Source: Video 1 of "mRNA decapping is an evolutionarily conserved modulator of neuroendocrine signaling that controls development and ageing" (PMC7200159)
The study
The authors change the level of DCAP-1, the essential co-factor of the enzyme that removes the 5' cap from mRNAs, in chosen tissues of the nematode Caenorhabditis elegans, and test what this does to ageing.

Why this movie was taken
It accompanies lifespan assays and compares the movement of old animals, since movement is used as a marker of ageing. Two panels are shown side by side, each with one adult worm, 20 days old. Left, labelled wt: wild type. Right, labelled synEx293: worms carrying a transgene that overexpresses a dcap-1::gfp fusion in all neurons (unc-119 promoter), in an otherwise wild-type background. The images are greyscale and look like transmitted light; no fluorescence is apparent, so brightness does not report the GFP fusion. In the lifespan assays worms were kept on agar plates with bacteria and tested by touch; whether the worms are touched in this movie is not stated. No clock or scale bar is visible in the frames supplied, and frame interval and playback speed are not given.

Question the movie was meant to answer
How do 20-day-old worms of the two strains move, and does their movement differ?

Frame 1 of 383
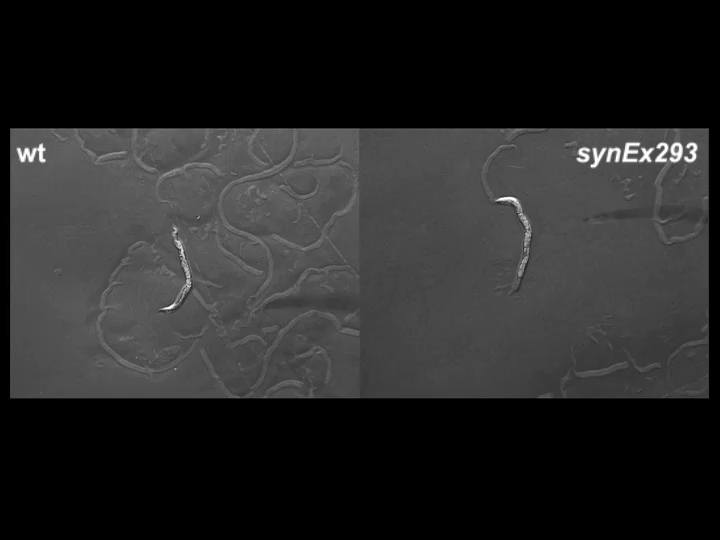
Two very old adults lie on agar, and the system under test is the motor circuit that makes them crawl. In *C. elegans*, command interneurons drive cholinergic motor neurons that contract body-wall muscle on one side, while GABAergic neurons relax the other. The alternating bends travel along the body and push against the groove it presses into the surface. With age, motor-neuron transmission and then muscle decline, so crawling slows and stops. DCAP-1 helps the decapping enzyme remove mRNA caps, committing those mRNAs to decay. Here extra DCAP-1 is supplied only in neurons, so any better movement would point to neuronal mRNA turnover influencing the ageing of the whole body.

At this moment each worm holds a shallow curve rather than a full crawling wave, but one frame cannot tell rest from slow movement. Both bodies look mottled inside, fitting aged intestine and gonad. The grooves record earlier crawling, more of them around the wild type, though their age and maker are unknown. One joins the curved end of the synEx293 worm, and short scuffs surround its other end, probably left by head swings. A dark, tapered shape near each worm may be a pick, so later movement could be touch-evoked.

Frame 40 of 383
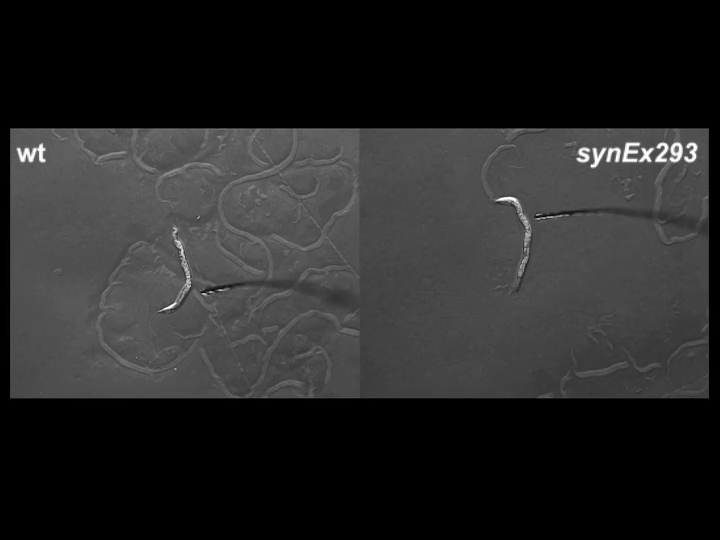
Neither worm crawls during this interval, so both motor circuits are producing little or no spontaneous locomotion. Each body keeps its shallow curve and place, with no bending wave travelling along it. In the wild type, the thin point of its tapered end straightens a little between about frames 10 and 35, perhaps a small tail-tip movement. This resting baseline does not yet separate the strains, because a worm that can still move may simply be quiescent, as old *C. elegans* often are.

The dark shape in each panel now behaves as a pick: it comes into focus as it is brought to the agar and stops just beside the body, without clear contact. The test is therefore very probably of touch-evoked movement. In *C. elegans*, touch receptor neurons open MEC-4 channels when the cuticle is indented and signal to the command interneurons, with anterior touch driving reversal and posterior touch driving forward crawling. Neither worm withdraws as the pick nears, which is no evidence of sensory failure while contact is unconfirmed.

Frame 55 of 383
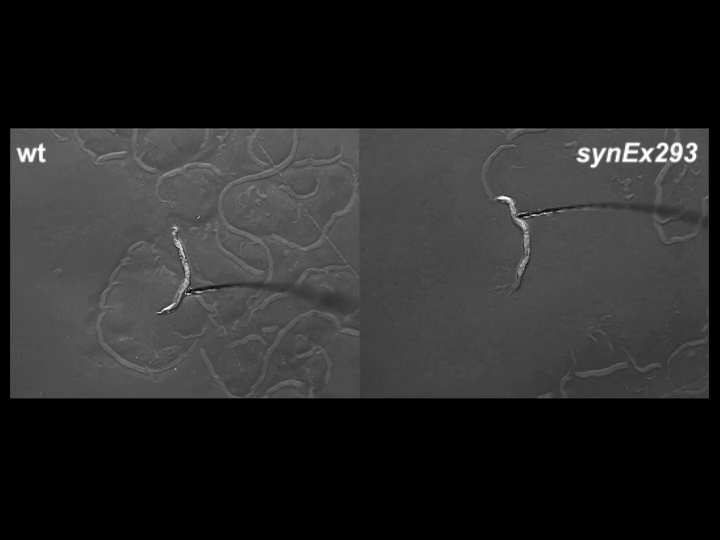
Both worms are now pressed by the pick, and neither has yet produced an escape wave. In the wild type, contact from about frame 43 dents the body wall into a sharp kink. By frame 55 the pick has eased back and the smooth curve is returning. That recovery probably needs no nerve or muscle command, since cuticle and internal pressure can spring the body straight. Neither end travels, but the small curl at the end away from the tapered one changes shape between about frames 44 and 54. Tension from the push could do this, or a slight muscle contraction there.

In the synEx293 worm, contact begins at about frame 45 and the kink at the pick deepens through frame 55, still under load. Most of the displacement lies beside the pick and is best read as passive. From about frame 52 a gentle bend also begins nearer the scuffed end, bulging against the direction of the push. Levering of the body could produce it, as could early muscle contraction.

A push this strong should reach the gentle-touch neurons, and in other studies harsh touch also recruits cells such as PVD (PMC7010410). A missing escape so far could reflect slow sensory signalling, motor output or muscle, or simply too little time. The strains do not yet differ.

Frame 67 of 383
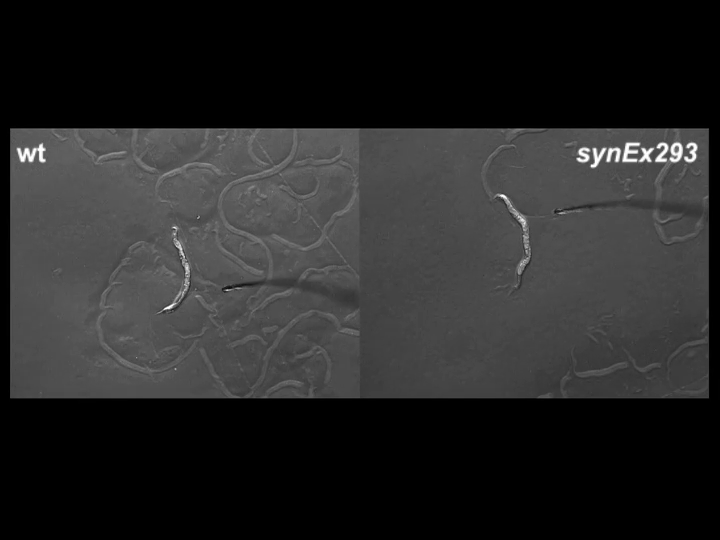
The synEx293 worm is probably making an active response, while the wild type shows no escape. As the pick leaves the synEx293 worm, between about frames 57 and 61, the kink at the contact site relaxes. That change alone is probably elastic recoil, as in the wild type. The bend nearer the scuffed end, which began under load, does not relax with it. It keeps deepening through frame 67 with the pick clear, and the scuffed tip starts to curl. Recoil would open a bend made by the push and would not readily deepen one away from it, so motor neurons are probably contracting body-wall muscle on one side. The bend's start during the press fits a touch response, though leverage may have begun it. It is small, and the worm has not clearly travelled. If the scuffed end is the head, as guessed earlier, the touch fell on the posterior half, which normally promotes forward crawling.

The wild type regains its smooth curve and does not withdraw as the pick retreats; the curl at its upper, less tapered end only loosens slightly. Its lack of escape therefore outlasts the stimulus, although this still cannot separate failed sensing from weak motor output or muscle.

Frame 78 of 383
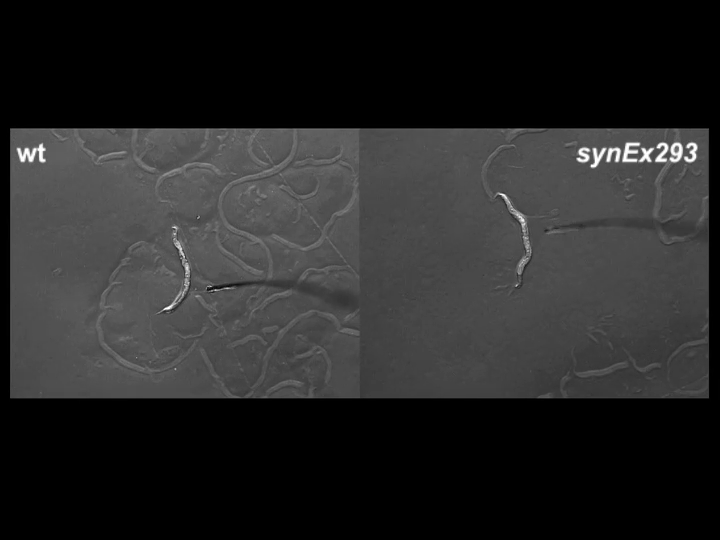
The synEx293 worm keeps making small movements after the pick has left it, supporting an active response over elastic recoil. Its scuffed end curls slightly among the scuffs, and the curve at the opposite end opens a little. The bend behind the scuffed end deepens a little more, but no wave runs along the midbody and the worm gains no clear distance. Its motor circuit is therefore probably producing local bends without coordinated crawling. If the scuffed end is the head, nerve-ring motor neurons could drive it largely independently of the ventral-cord neurons that move the body. In other studies, the most decrepit old *C. elegans* move only the head or tail when prodded, so this weak response alone does not show preserved locomotion.

The wild type keeps its body curve, and its small terminal curl loosens only slightly, so no delayed escape has appeared. The pick is closing in on it again, though contact is not visible. The difference between these two worms is still small.

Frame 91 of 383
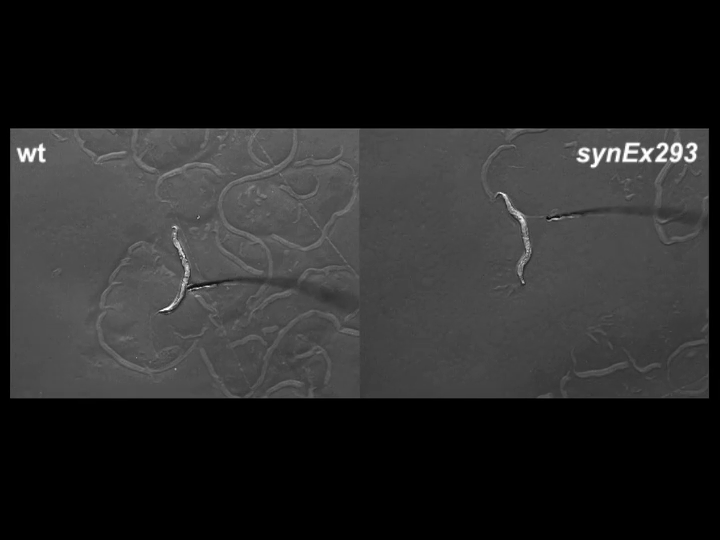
The synEx293 worm makes another local movement before the pick touches it a second time. Its scuffed end holds a slight curl to about frame 84, uncurls from about frame 86, then swings faster by frame 91 toward the side the pick is on and clears the scuffs. The opposite end and midbody hold their places, so body-wall muscle near that end is probably bending it without a wave running down the body. The pick is lowered beside the worm but still separated by a gap, so this swing is not a direct response to new contact. It may be spontaneous, a lingering effect of the first touch, or a reaction to agar disturbance. Such sweeping fits the guess that this end is the head and made the scuffs. So does the pale stretch between the moving tip and the front of the dense, granular gut, where a pharynx would lie.

The wild type is touched again, with contact appearing by frame 91 and its curve slightly flattened there. Both ends stay put, so this is probably passive indentation. It has shown no escape since the first touch, but it is too soon to judge its response to the second.

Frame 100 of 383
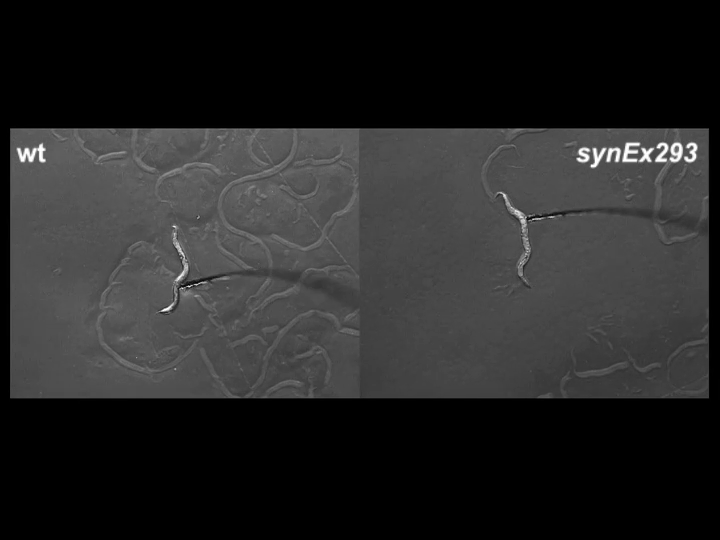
The synEx293 worm continues the sweep of its scuffed end toward the pick's side, and most of that sweep is over before the second touch. The end swings quickly to about frame 94 while the pick is still clear. It then extends only slightly further from about frame 96 to 99, the interval in which the pick reaches the body. The main movement therefore cannot be a reflex to this contact, and the last small extension could be ongoing movement, a fast touch response or partly mechanical. Its position far from the contact favours active contraction of local body-wall muscle. The opposite end stays in place and no wave crosses the midbody, so crawling has not been triggered.

The wild type is mainly being deformed. The pick pushes its body wall inward, slowly until about frame 94 and then more deeply, turning the smooth curve into a sharp kink by frame 100. Its small terminal curl holds until about frame 99. Bending confined to the load needs no muscle command. Even this stronger push has drawn no visible withdrawal so far, but the stimulus is still being applied.

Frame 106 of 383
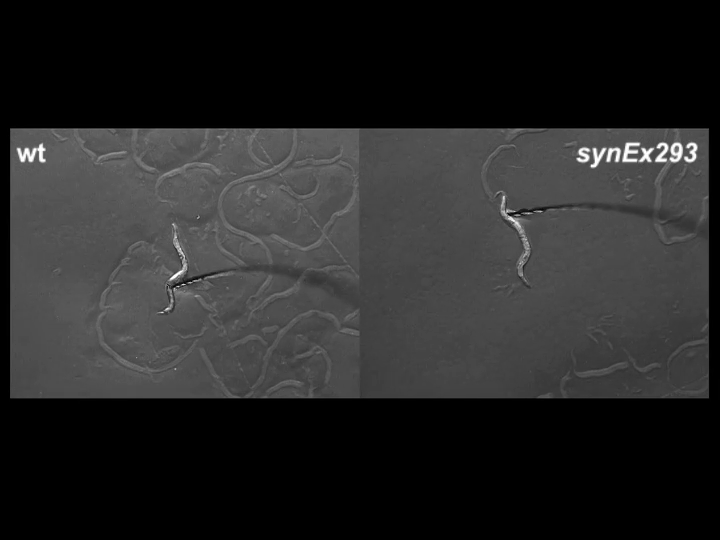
Neither worm answers the second touch with crawling, but the wild type now makes its first distinct movement away from the pick. Between about frames 101 and 105, its small terminal curl opens and the tip straightens outward. The uncovered end shows a pale stretch ahead of the granular gut, where a pharynx would lie, while the opposite end tapers to a thin point. The moving end is therefore probably the head, and the pick is on the posterior half. Tension from the deepening push could pull a curl straight, but it should draw the tip toward the load, whereas the tip extends away from it and the front of the gut hardly shifts. Head muscle acting on a touch signal is therefore the likelier cause. The kink itself is passive.

In the synEx293 worm, the pick drives the body wall sideways slowly at first, then faster from about frame 103, making a sharp kink by frame 106. The tapered end begins to slide out of its hooked groove, as expected for a soft, pressurised body pulled by the load. The scuffed end holds its bent posture, so the deepening push has not added to its swing. If that end is the head, this push too falls on the territory of the posterior touch neurons, yet no forward wave has appeared.

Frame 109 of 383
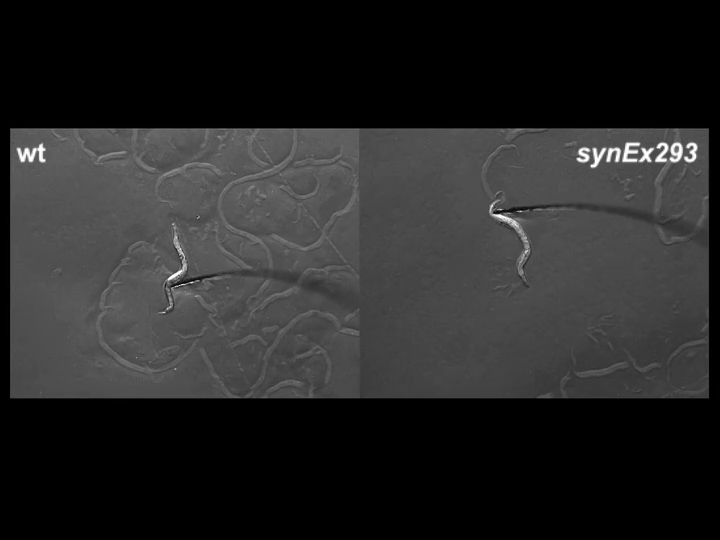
The synEx293 worm is still being bent passively rather than escaping. The pick drives the body wall sideways, fastest in the last step to frame 109. The thin tapered end is pulled out of its hooked groove by about frame 108 and trails around the pick, leaving the pale groove behind on the agar. The scuffed end shifts only slightly and the midbody keeps its existing bend. Deformation that follows the pick's direction and speed fits a flexible, pressurised body dragged by a load. It needs no motor-neuron command, though weak muscle resistance could be hidden. The adhesion holding this end was evidently weaker than the push.

The trailing end narrows to a fine point, as a hermaphrodite tail does, supporting the guess that the scuffed end is the head.

The wild type stays kinked under an almost steady push, with no clear withdrawal. Its head keeps the straightened posture it has just taken up. Release of both picks will be more informative about remaining motor output than these loaded postures.

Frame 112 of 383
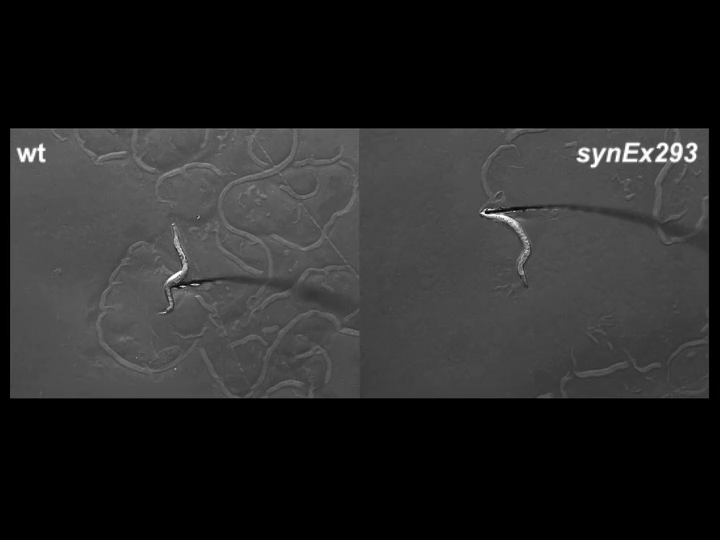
The synEx293 worm is dragged further by the pick, with no visible escape. The contact region is driven sideways through about frame 111 and then stops with the pick, as expected for a soft, pressurised body yielding to load. The tail is pulled around the pick and out of sight against it, leaving an empty loop of groove and a fine trail that leads to the body's new point. The agar film therefore did not hold this end against a strong push.

The scuffed end swings back slightly from its sweep, far from the load. Relaxing body-wall muscle could do this, but so could tension along the body, and no crawling wave follows.

The wild type keeps its kink while the pick's shaft shifts, probably as the push begins to ease. Its head stays straight, with the earlier curl gone, and makes no further clear movement. Neither motor circuit has yet produced crawling.

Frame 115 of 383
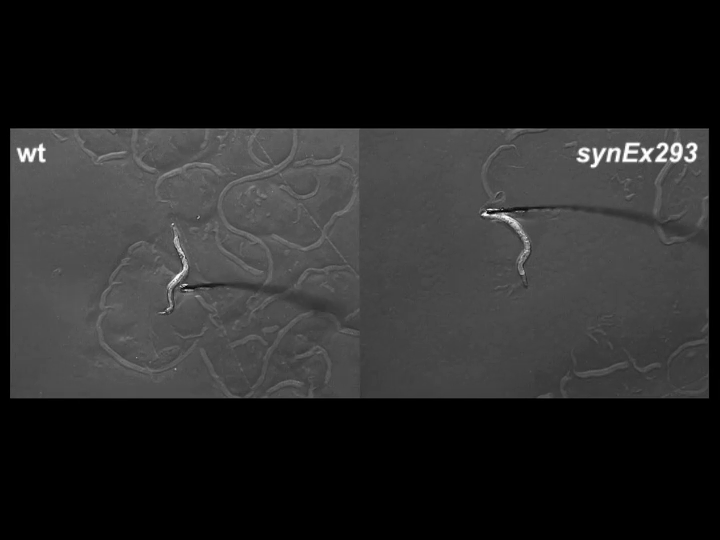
The wild type is now released from its second touch, and its body recoils without any sign of an escape. As the pick backs off, reaching the body's edge at frame 114 and leaving a small gap by frame 115, the sharp kink opens into a gentler S-shaped bend. The large change is confined to the stretch that was loaded and follows the pick's withdrawal. Elastic cuticle and internal pressure probably account for it, as after the first touch. The remaining bend may reflect slow recoil or adhesion to the agar film, and does not require muscle contraction. The head stays uncurled and changes outline only slightly as the load comes off. It does not spring back to its former curl, which argues against simple stretching by the push. With the pick clear, a weak response can no longer be masked by load, so the next frames test the wild type's motor output more fairly.

The synEx293 worm stays folded at the pick, which has barely moved, and its scuffed end is almost still. The slight swing back seen there has not developed into a wave, leaving this worm's response to the second touch undecided.

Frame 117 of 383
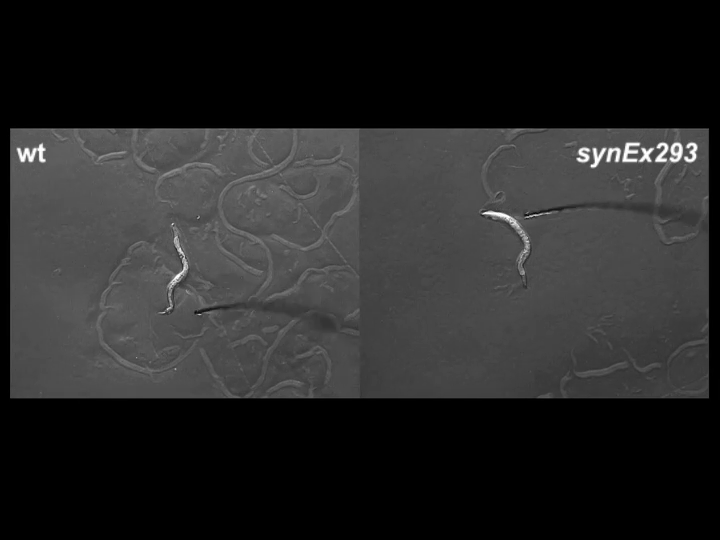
Both worms are now free of the second touch, and neither answers the release with an escape. In the synEx293 worm, the pick slides back from the displaced end by frame 116 and is clear of the body by frame 117. The body barely recoils: that end stays where it was pushed and continues smoothly into the midbody bend. Adhesion to the agar film probably holds it there against the elasticity of cuticle and internal pressure, without any need for sustained muscle contraction. The uncovered end is unfolded and tapers to a tip, with the fine trail of its drag leading back to the empty groove. The scuffed end swings back a little more as the pick leaves, by about one percent of body length, which could be passive unloading.

The wild type keeps its S-shaped bend as the pick retreats, so fast recoil has stalled short of the smooth curve it regained after the first touch. This leftover shape is probably passive too. Its head remains uncurled. The interval is short, so a delayed response remains possible in either worm.

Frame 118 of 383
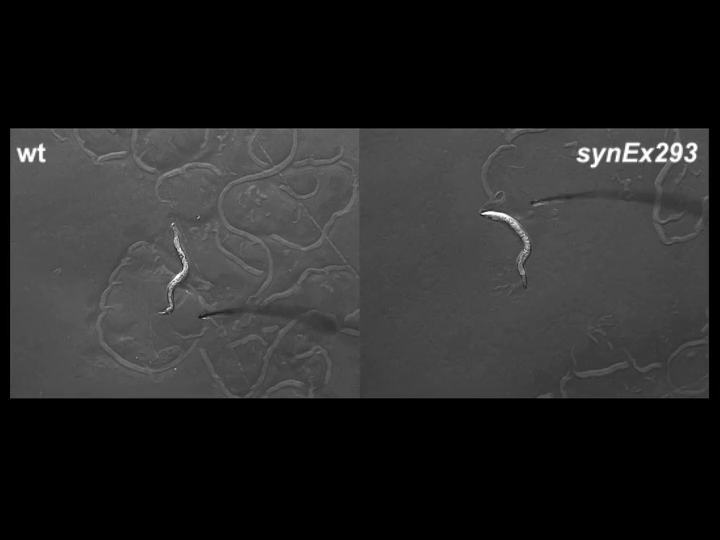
Neither worm moves visibly over this single-frame step, so release from the second touch has not yet triggered an escape in either motor circuit. Only the picks change, both drawing further from the bodies. The synEx293 worm keeps the bend it was pushed into even as the gap to the pick widens. This fits a body held by the agar film, though steady muscle tone cannot be excluded. Its scuffed end is quiet for now. The wild type keeps its S-shaped bend, with its head still uncurled.

One frame is too short to count as failure to respond, because slow sensory signalling or weak transmission to muscle could still delay movement in animals this old. With both bodies unloaded, any new bend would now be easier to credit to muscle.

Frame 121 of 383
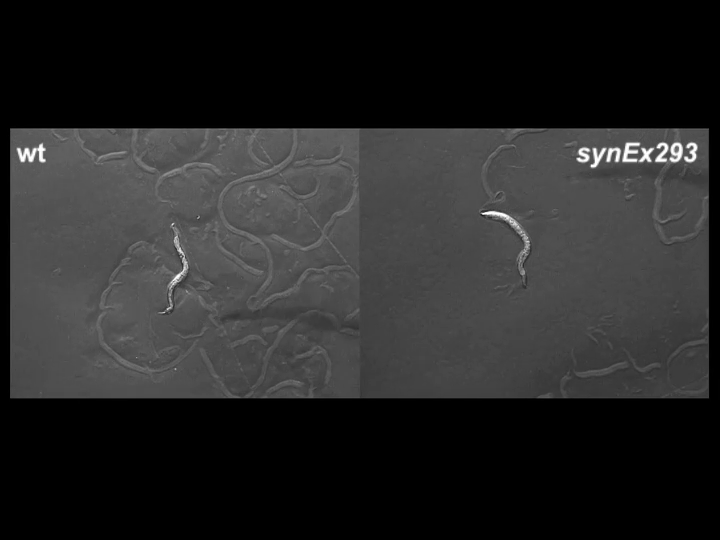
Neither worm crawls or withdraws as the second stimulus ends. The picks draw back and blur as they lift off the agar, the synEx293 one faster, and neither body shifts with them. The synEx293 worm stays where it was pushed with its scuffed end quiet. The wild type keeps its S-shaped bend, but the tip of its uncurled head begins to tilt slightly toward the side opposite its former curl. That change is near the limit of what can be seen, though no load acts on it. Body shapes that hold after unloading still fit adhesion to the agar film, with no need for muscle to maintain them.

This stillness does not yet count against the synEx293 worm. After the first touch, its scuffed tip began to curl within about ten frames of release, and only about four have passed now. The wild type has been free for about six frames and shows no escape, which still cannot distinguish lost touch sensing from weak motor-neuron output or muscle.

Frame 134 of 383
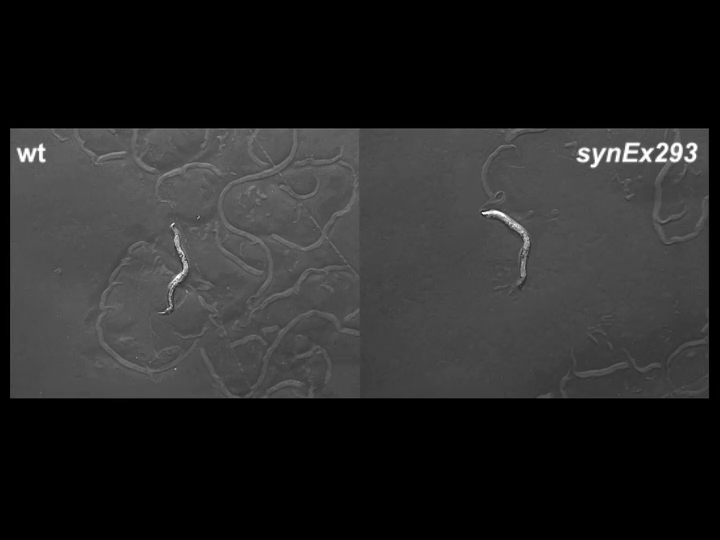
The synEx293 worm moves again with no pick touching it, and this time the bending reaches its midbody. The scuffed end swings gradually back toward the scuffs, reversing its earlier sweep. Meanwhile, clearest from about frame 130, the smooth midbody arc tightens into a sharper bend and the stretch leading to the scuffed end straightens. Elastic recoil should open a bend left by the push, not sharpen it, so body-wall muscle is probably contracting on the inner side of the bend. If the scuffed end is the head, ventral-cord motor neurons behind it may now be contributing, beyond the head-only movement I suggested earlier. The displaced end barely shifts and no full wave follows, so this is not crawling. It could be a delayed touch response or spontaneous.

The wild type is not silent either. Its head tip keeps tilting toward the side opposite its former curl, far from where it was pressed, and its body holds the S-shaped bend with only a slight opening. Head muscle is probably bending the tip, although slow recoil of the body could also push the head against the agar. The worms now differ in how much of the body moves: midbody and head in the synEx293 worm, head alone in the wild type.

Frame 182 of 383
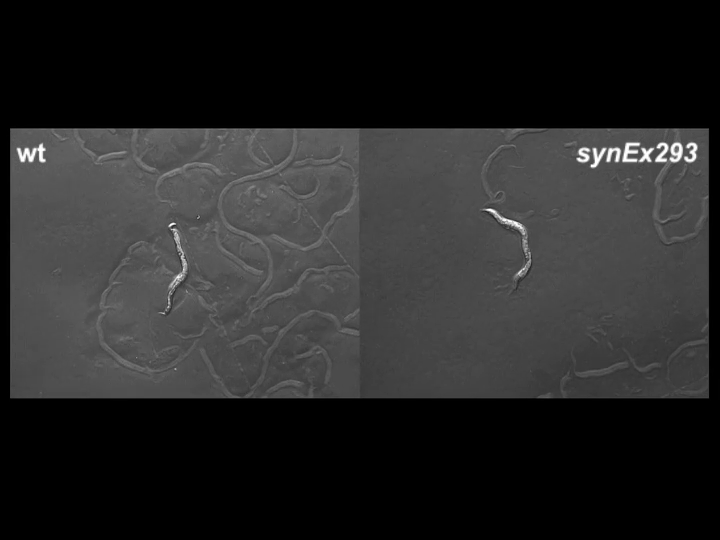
The synEx293 worm's motor circuit now carries bends along the body, but still without clear crawling. Its midbody bend shifts toward the displaced end by about frame 150, and the stretch near that end takes on an opposite curve. Meanwhile the scuffed end curls sideways, and that curl grows into a new bend that moves gradually toward the midbody from about frame 158. The scuffed end then extends back into the scuffs between frames 174 and 182, faster than the bend travelled. With no pick in view, successive body regions must be contracting in turn. If the scuffed end is the head, this is the head-to-tail direction of forward crawling. The displaced tip hardly advances, so the wave is probably too weak or slow to overcome adhesion to the agar. Touch-evoked and spontaneous drive remain indistinguishable.

The wild type's head continues its slow bend and by frame 182 is hooked toward the side opposite the curl it held before the second touch. The brightening of the tip probably reflects its new angle to the light. Its tail stays put, while the S-shaped bend opens slowly and the front body shifts headward by a few percent of body length. Residual recoil could explain the opening and might help bend the head, but a full reversal of the head curl points to muscle.

